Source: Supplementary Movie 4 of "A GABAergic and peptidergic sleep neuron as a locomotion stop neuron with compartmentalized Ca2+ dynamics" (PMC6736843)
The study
RIS is a single GABA- and neuropeptide-releasing neuron known from earlier work on sleep-like quiescence. The authors activate it with light in adult worms, and also record its own activity, to test what it does in locomotion.

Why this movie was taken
To look at neurons while RIS is stimulated. One physically immobilised worm expresses the light-activated channel ChR2 in RIS and a red calcium indicator (RCaMP) in many cholinergic neurons, including motor neurons; the head ganglia are imaged. It was raised with all-trans retinal (+ATR), which ChR2 needs to work. The opening card reads "moving average 11 difference video": colours show change, not calcium level. Red is a fluorescence increase, blue a decrease, black little or no change; blue is not the stimulating light. The paper's protocol has periods before, during (60 s) and after blue light; whether the frames mark light-on is not known. Recorded at 20 frames per second, played 20 times faster. No scale bar or orientation is given.

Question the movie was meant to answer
Does calcium activity in the head cholinergic neurons differ between periods with and without RIS photostimulation, and if so, how?

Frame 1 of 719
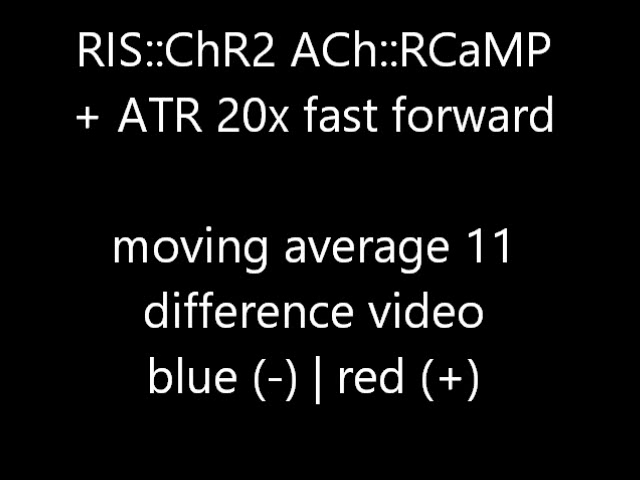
The circuit here is the worm's head motor system and a single neuron that may hold it in check. Cholinergic neurons in the head ganglia around the nerve ring, including motor neurons, excite muscle and other neurons. In other work, their calcium rises and falls with forward, reverse and head-bending commands, and such activity persists in immobilised worms, so a pinned animal can still reveal motor drive without moving. RIS sends its process into the nerve ring and releases GABA, which can inhibit within a fraction of a second, and neuropeptides such as FLP-11, which act more slowly and beyond direct synapses.

In this animal retinal makes ChR2 functional, so blue light should depolarise RIS, while RCaMP reports calcium in the cholinergic cells. The test is whether their fluctuations weaken, synchronise or persist during stimulation, and whether they recover afterwards. Because the display shows change, a quiet cell and a steadily active one would both look dark; only transitions appear. Blue light can also affect worms through their own photoreceptor LITE-1, which this animal alone cannot exclude.

For now the circuit's state is unknown: the frame is only the title card, confirming the genotype and retinal, with no neurons visible and no baseline yet.

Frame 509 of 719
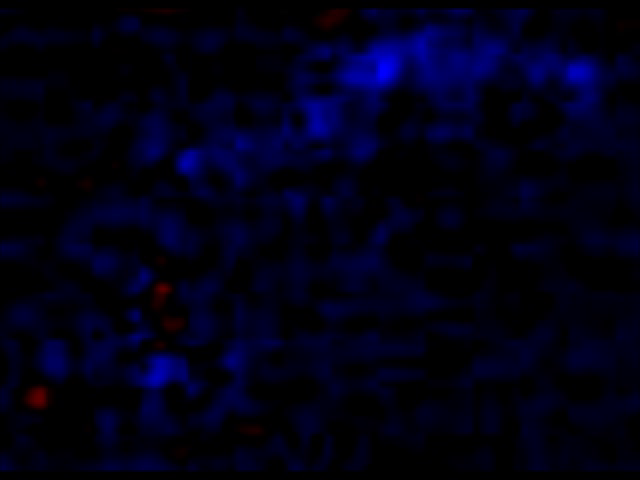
The head cholinergic neurons have been bursting together repeatedly and are now recovering from the latest burst. An outline shown beforehand places the RCaMP cells in a band along one side of the head, with a branch crossing the terminal bulb of the pharynx. Calcium rises almost simultaneously in three compact groups along the band and a fourth in the branch, in eight joint bursts about 5–13 s apart if playback is 30 frames per second, plus weaker or partial ones; one, just before the last burst, was mostly confined to two groups. Each rise is followed by a dimmer, more diffuse fall, as now. That fits depolarisation opening voltage-gated calcium channels, then calcium clearance and release from RCaMP.

Such synchrony across separate clusters suggests shared input, perhaps a premotor command relayed through chemical synapses and gap junctions. A slight head twitch could contribute where increases and decreases lie side by side, but in the strong bursts nearly all the outlined cells rise without a matching fall.

The network is therefore spontaneously active in a pinned animal, with spacing too uneven to call a clock. The falls need not be inhibition by RIS, since any transient decays this way, and no light marker has appeared yet.

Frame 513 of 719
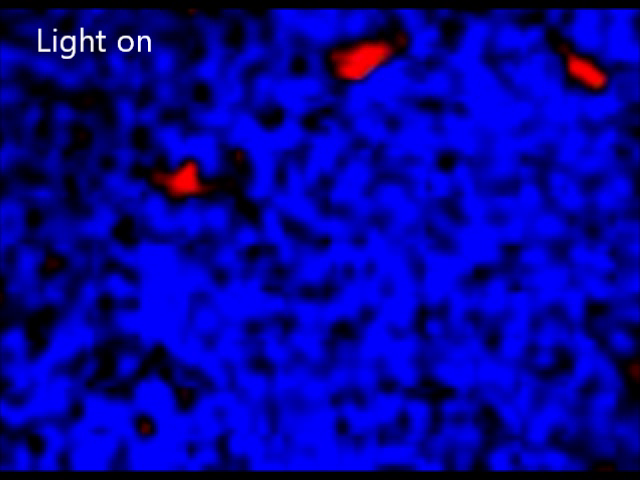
RIS is probably now being driven by blue light through ChR2, since the frame is marked "Light on", yet the head cholinergic neurons do not show a clean, immediate shutdown. The whole field, tissue and empty space alike, first jumped to a saturated increase, then swung to a decrease in this frame. No neuron could do this, so it marks blue light adding to the recorded signal; another movie of this study also brightens throughout, background included, while its light is on.

Against that decrease, three compact neuron groups still show strong increases, while the fourth, which took part in the earlier bursts, shows none. RCaMP does not photoswitch in blue light as some red indicators do (PMC3586699), but direct excitation by the extra light could still raise its signal where the protein is concentrated. If the rises are calcium, they could be one more burst of the ongoing series, a LITE-1 response to light, or excitation or disinhibition downstream of RIS.

The repeated bursts before this now look like the pre-stimulation baseline. Whether joint transitions fade while the light stays on is the informative test.

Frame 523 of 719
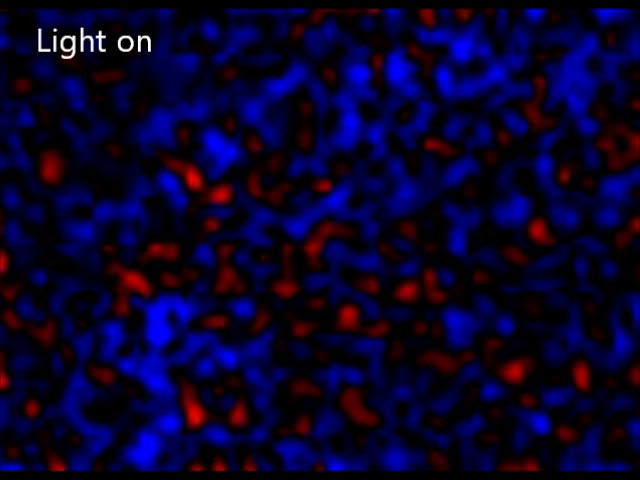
The head cholinergic neurons have stopped showing joint calcium rises while RIS is probably still being driven. The three groups that rose at light onset lost their increases almost at once, and none has fired a new coordinated burst. Most of what is visible is scattered small rises and falls that change place from moment to moment, as expected from detector noise, which is several times stronger under the light.

This fits RIS damping the network, with GABA probably acting first and FLP-11 sustaining the effect. But steady calcium, high or low, would look the same here, and a natural pause between bursts could also explain a silence of only a few seconds.

The field-wide decrease shrank together with the three increases, which favours a light-onset step or a brief onset response over ongoing firing. Beneath the flicker, all the neuron groups fall somewhat more than the tissue between them, most visibly in the fourth. Their calcium may be settling after the onset rise or draining as excitation drops, though bleaching where RCaMP is brightest could do the same.

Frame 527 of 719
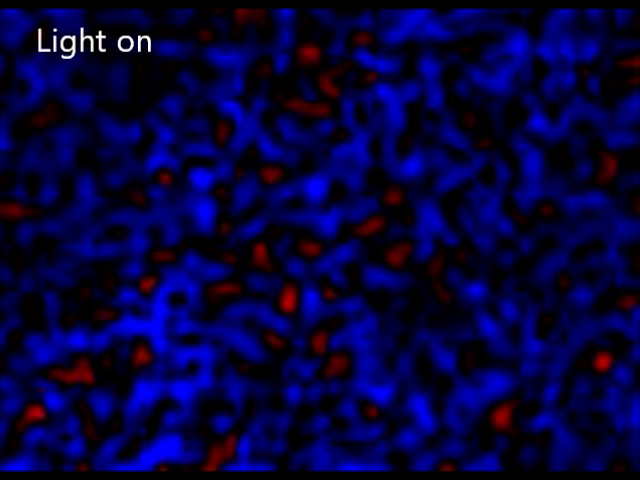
The head cholinergic neurons remain without a coordinated burst while RIS is probably still driven. The few small rises do not stay on the same cells from moment to moment, so they look like noise rather than firing, and no neuron group stands out as it did before the light. The silence is now slightly longer, which modestly supports sustained damping by RIS, but it could still be a gap between bursts.

Falls now outnumber rises across the field. The patchy decrease near the fourth group persists, so it is less likely to be random flicker. Calcium may be draining slowly from those neurons as excitatory drive drops, perhaps under GABA or FLP-11. However, RCaMP bleaching would also lower the signal, most strongly where it is brightest, and the falls spreading between ganglia suggest that bleaching or background drift contributes.

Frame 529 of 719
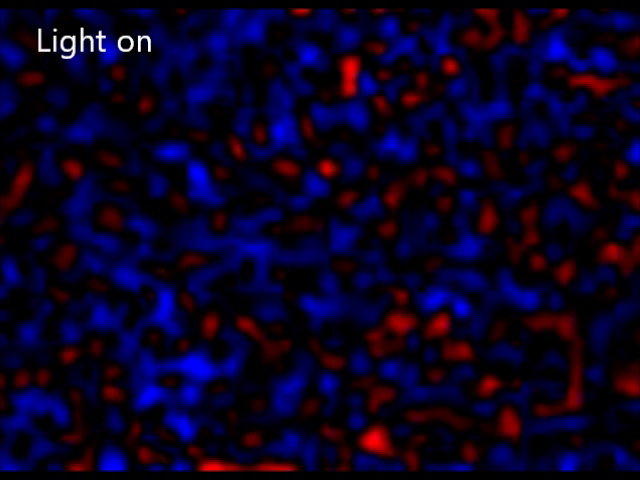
The head cholinergic neurons are still not firing together while RIS is presumably being driven. Small rises are more numerous than a moment ago, but they are scattered, differ from those just before and do not gather in all the groups that fired earlier, so they give no good evidence that activity is returning.

Falls still outnumber rises, only less strongly. The balance has already swung back and forth over the last few seconds, so this is a fluctuation of the whole field, probably of illumination or background, and not a change in the neurons. The decrease near the fourth group remains but is weaker in this frame, and another group falls as well. That keeps a local fall in calcium possible, perhaps from reduced excitatory drive under RIS, although local bleaching could look the same. The silence has now lasted about as long as the longest pause between strong baseline bursts, so it is only beginning to be informative; a joint rise appearing now would argue against damping.

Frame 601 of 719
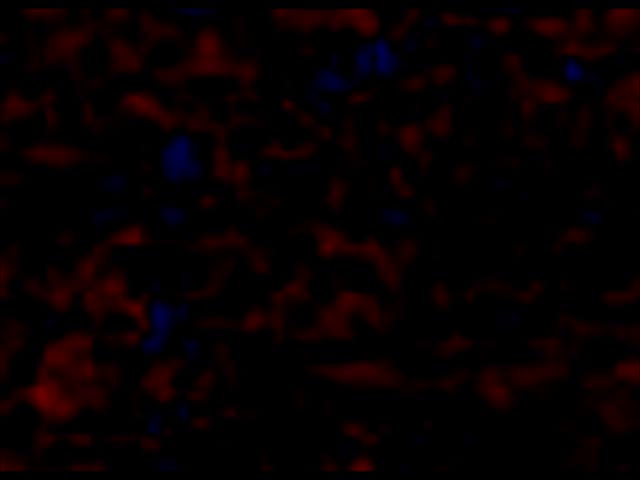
RIS has probably just been released from ChR2 drive, since the "Light on" label has disappeared, but the head cholinergic neurons have not yet resumed a coordinated burst. Throughout the rest of the light period no joint rise of the separate groups appeared; only isolated ones flickered, such as a brief compact rise in one group a few seconds before light-off. The silence lasted most of the 60 s, several times longer than any pause between strong baseline bursts, and baseline-strength bursts would have stood out above the noise. This makes sustained damping by RIS through GABA and FLP-11 more plausible.

The decrease in the fourth group persisted for about the first half-minute of light, then eased and gave way to brief rises and falls. That course fits calcium settling to a lower level as excitation drops, or bleaching that slows.

At light-off the whole field became smoother at once, so the light-added noise has gone. The faint rises, including a broad one beyond the fourth group, lie largely outside the outlined neurons and are not good evidence of disinhibition. ChR2 closes within tens of milliseconds, whereas peptide effects can outlast it, so recovery may lag.

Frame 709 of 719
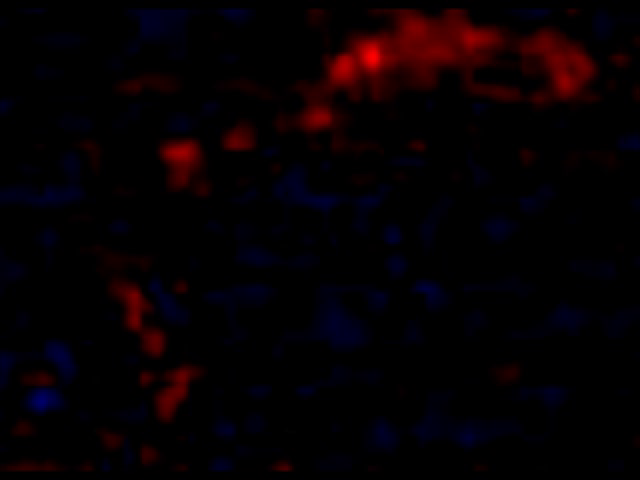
The head cholinergic neurons are firing together again, more than a minute after RIS was presumably released from ChR2 drive. Recovery came in steps. For nearly half a minute after light-off only faint, mostly field-wide fluctuations appeared. Then all four groups rose together weakly, followed later by two rises mostly limited to the groups along the band. Now, after faint diffuse falls, calcium has risen abruptly and almost simultaneously along the whole chain, while the tissue between stays nearly unchanged, which argues against an illumination step. Head movement may explain small paired rises and falls, but most rises have no matching fall.

The shared excitatory drive is therefore intact, so the silence under light was not lasting damage or loss of RCaMP signal. But the bursts are rarer and, as displayed, their joint rises are less than half as strong as most before the light. Reversible damping by RIS fits, perhaps with neuropeptides such as FLP-11 delaying recovery: in earlier work, driving RIS with ChR2 quieted wild-type worms but not flp-11 mutants (PMC4805538). Bleaching by the blue light, adaptation to it, or spontaneous variation in one animal could also leave bursts weaker and sparser.

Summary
In immobilised worms, head cholinergic neurons can stay active as a coupled motor network, and RIS can inhibit them through GABA and, more slowly, neuropeptides. Assuming the labelled light period is the stated 60 s, one movie frame is about 0.67 s. For about 60 s before light (frames 421–510), calcium rose together in three neuron groups along the outlined band and a fourth in its branch, in eight bursts 5–13 s apart plus a few weaker or partial ones. At light onset (frame 511) the whole field jumped and then fell, while three groups still showed compact rises at frame 513. This is probably mostly optical, though a last burst cannot be excluded. During light (to about frame 600) joint bursts disappeared, leaving scattered changes and, in the first half-minute, a fall of the neuron groups relative to nearby tissue, longest in the fourth. After light, a weak joint rise came at frame 643, about 28 s after light-off, partial rises at 677 and 687, and another joint rise at 709. RIS probably damped shared excitatory drive reversibly, but RIS activity itself was not recorded.

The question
Yes: the movie partly answers it. Coordinated calcium transitions were frequent before light, absent during it after the onset step, and returned sparsely and weakly afterwards. Frames 485 and 507 show the baseline, 523 to 599 the quiet period, and 643 and 709 recovery. The groups rose and fell almost in unison before light and nearly independently during it. Loss of transitions does not establish low calcium, because steady calcium also looks dark. Noise was four to five times greater under light; bursts of baseline strength would still have stood out, but about a quarter of bursts as weak as the later ones could have been missed. The light-onset changes should not be read as excitation or inhibition. One animal without a no-retinal control cannot separate RIS from direct light effects.

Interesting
First, the baseline bursts recur, but unevenly. They may reflect intermittent premotor commands or an intrinsic oscillation, as known in cholinergic A-class motor neurons (PMC5780044). I am confident of the repetition and the synchrony, not of a regular rhythm, and head twitches could contribute. Motion-corrected traces with a calcium-insensitive reference, plus silencing of premotor neurons, would test this.

Second, bursts after light are rarer and, as displayed, joint ones are less than half as strong as most before it. Baseline bursts did not fade progressively over their minute, so bleaching by the imaging light alone is a poor explanation; bleaching by blue light or adaptation to it remains possible. Peptides such as FLP-11 may outlast RIS depolarisation; in earlier work RIS stimulation failed to quiet *flp-11* mutants (PMC4805538). Confidence is moderate for the weakening, low for its cause. Longer recordings comparing wild type, *flp-11* mutants, GABA-deficient *unc-25* mutants and no-retinal animals would separate these.

Third, weaker events are often confined to the same groups along the band, before light (frame 501) and after it (677, 687). These neurons may lead and recruit the others, or may simply give the strongest RCaMP signal and so be the last to drop out of view. Confidence is low. Identifying the cells and measuring their onset order at full frame rate, then silencing candidate leaders, would test this.

